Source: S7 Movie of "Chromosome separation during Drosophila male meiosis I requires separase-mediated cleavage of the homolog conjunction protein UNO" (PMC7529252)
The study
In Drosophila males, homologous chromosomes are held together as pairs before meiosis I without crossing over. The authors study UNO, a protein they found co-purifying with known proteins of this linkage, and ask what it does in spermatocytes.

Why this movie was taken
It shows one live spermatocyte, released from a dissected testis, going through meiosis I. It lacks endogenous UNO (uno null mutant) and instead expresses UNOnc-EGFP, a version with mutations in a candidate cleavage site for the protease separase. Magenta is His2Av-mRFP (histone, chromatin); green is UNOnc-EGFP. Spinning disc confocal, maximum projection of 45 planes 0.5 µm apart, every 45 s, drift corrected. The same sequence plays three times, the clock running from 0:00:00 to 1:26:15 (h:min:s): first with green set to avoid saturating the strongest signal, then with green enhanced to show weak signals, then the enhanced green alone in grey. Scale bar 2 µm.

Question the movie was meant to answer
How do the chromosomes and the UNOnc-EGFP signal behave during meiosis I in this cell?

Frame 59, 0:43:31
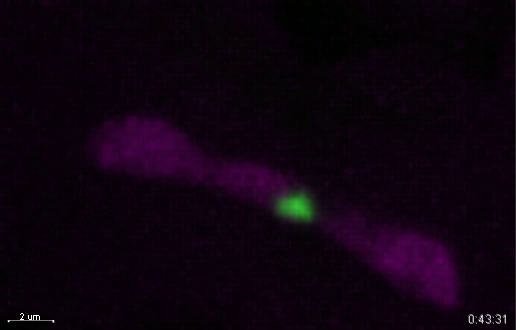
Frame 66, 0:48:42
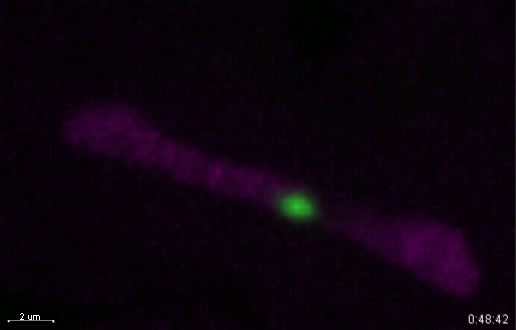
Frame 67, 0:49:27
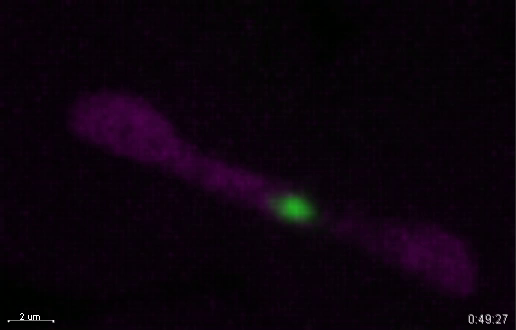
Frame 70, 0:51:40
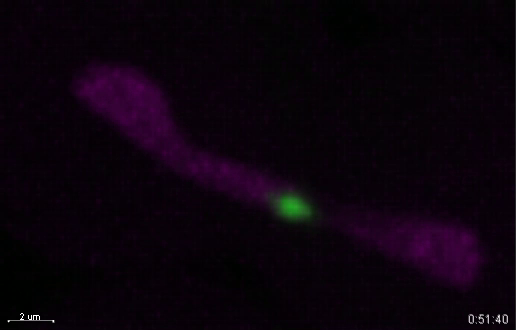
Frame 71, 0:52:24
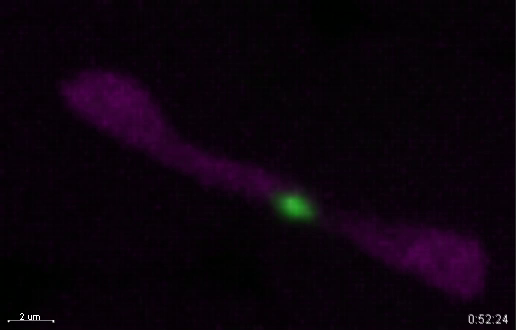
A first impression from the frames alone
A probable cleavage furrow starts on both sides of the bridge, stalls and retreats. Frames: notches without soluble histone signal enter from one flank from about 35 min, then the other by about 51 min, and withdraw by about 55-60 min. The diffuse signal in the UNOnc channel separates into two clouds and rejoins after about 1:07. Both linked sets then appear to share one cytoplasm. Inference: unreleased homologs may block cytokinesis physically, or the bridge may engage a chromatin-sensing delay. Photodamage, or the culture of a released cell, could also make a furrow fail.

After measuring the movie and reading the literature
Cell starts dividing around stuck chromosomes, then reverses
In one fly sperm-forming cell whose paired chromosomes could not be released, the cell appeared to begin pinching in two around the chromosome bridge and then relaxed, and the bridge, which had thinned, grew thick again instead of being cut.

The decisive tests could not be run: no membrane or myosin marker, no test of shared cytoplasm, no dose-matched unbridged group. What follows concerns one cell.

This spermatocyte carries UNO that resists separase, so its homologs stay tied and a chromatin bridge forms at anaphase I. After bleaching correction, gaps free of cytoplasm enter from both flanks. The upper appears at about 34 min, is deepest near 44-48 min and leaves the field by about 56 min; the lower comes within 2.9 um of the UNOnc dot at about 52 min and recedes. The dot is pinned, so this is not drift. Diffuse green bends into a V aimed at the bridge, parts (valley ratio 0.42-0.43 at about 58 min) and rejoins (0.95-0.98 at 78 min). Bridge signal dips from 0.73 to 0.40, then rises to 2.04 while the lobes approach. The reader's observation stands.

Some measurements go against the reading. Green separation is nearly absent while the upper notch is deepest and peaks only later. The 0.5 um neck first measured is threshold-dependent; half-maximum width stays at or above 0.8 um. In S8, same genotype, the bridge also thins and rewidens although no notch is readable, so nuclear stretch and relaxation may contribute. And S6 shows that a cleft can fade although nuclei remain separate.

Still, where a furrow did close, in S6, bridge signal fell to nearly zero and stayed there. Here it grew. I put true reversal at about 70%.

Why it reversed is untested. Two of two cells without a persistent central bridge, S2 and S9, stayed divided. But of the two other bridged cells, S6 cut its bridge and S8 cannot be read. A bridge is therefore not sufficient to stop a furrow, and light or culture damage remains open.

The paper says bridges were 'often' cut by cytokinesis, without counts or described exceptions. Fig 7A appears to show this cell still joined at 1:26:15, without outline. S4 Fig omits UNOnc; S5 and S7 do not show it. The nearest opened paper, PMC4847790, reports irregular cytokinesis after separase depletion, by cutting or nucleate plus anucleate products; furrow regression without bridges is known in spermatocytes. What remains new is one apparent case of ingression and reversal around an uncut homolog bridge. Next: membrane and myosin markers, scored against bridge and light dose.

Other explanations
1. Extracellular wedges between neighbours, or cell-shape change, with bridge stretch and relaxation independent of any furrow (about 15%). For: notches reach the field edge, neighbours lie at top right and bottom, S8 bridge behaves similarly with no readable notch. Against: the green crescent bends into a V aimed at the bridge.
2. Furrow completed and daughters pressed together (about 12%). For: the S6 cleft fades from 0.58 to about 0.97 of field level although its nuclei remain separate, so fading alone proves nothing. Against: S6 bridge signal goes to near zero and stays there; here it rises.
3. Photodamage or culture stress as cause of a true regression (about 30%, compatible with the main reading; untested). For: 45 planes every 45 s for 86 min, strong bleaching. Against: S2 and S9 finished, but with 37 and 30 planes, so not dose-matched.
4. Chromatin-sensing abscission delay as cause (about 5%, untested): it acts at a nearly closed bridge, and spermatocytes do not normally abscise (PMC8870657 abstract).
5. Drift, bleaching or splicing (under 3%): pinned dot and normalisation argue against it. The green pass is the same recording redisplayed, so it is a second channel, not an independent repeat.

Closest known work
Nearest, opened: PMC4847790 (passages). Separase-depleted spermatocytes form telophase I bridges and have 'irregular' cytokinesis: nucleate plus anucleate cells, or cutting through the mass. Same: conjoined homologs, bridge, abnormal cytokinesis. Left as new: ingression then apparent reversal with the bridge uncut, with separase present, in one cell.
Opened, passages: PMC4631508, furrow regression in exocyst-mutant spermatocytes and others; differs, no chromatin bridge. PMC9767379, UNO-TEV repeats the massive telophase I bridges; no furrow outcome in the passages found. PMC2562520, condensin II mutants with anaphase I bridges; only unrelated cytokinesis text matched. PMC7260282 and PMC7529219: no keyword match; the latter returned only a short text.
Abstracts only: PMC5569077, trailing chromatids prolong myosin activity and elongation; PMC8160109, PMC8699595, PMC5192180, bridges can lead to cytokinesis failure or binucleate cells.

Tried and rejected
Cleft fading as sole proof of regression: rejected, S6 loses its cleft with nuclei separate. Bridge thickening as sole proof: weakened, S8 thins and rewidens without a readable furrow. The 0.5 um neck width: withdrawn as an absolute value, threshold-dependent. First green ratio: valley search hit its range limit before frame 68; redone with fixed axis and two bands. First dot tracking was caught by the timestamp; replaced. Late notch-to-dot jumps, early chromatin lengths and automatic S6 thickness: not used. S4 Fig as a test of undivided cells: UNOnc not included.

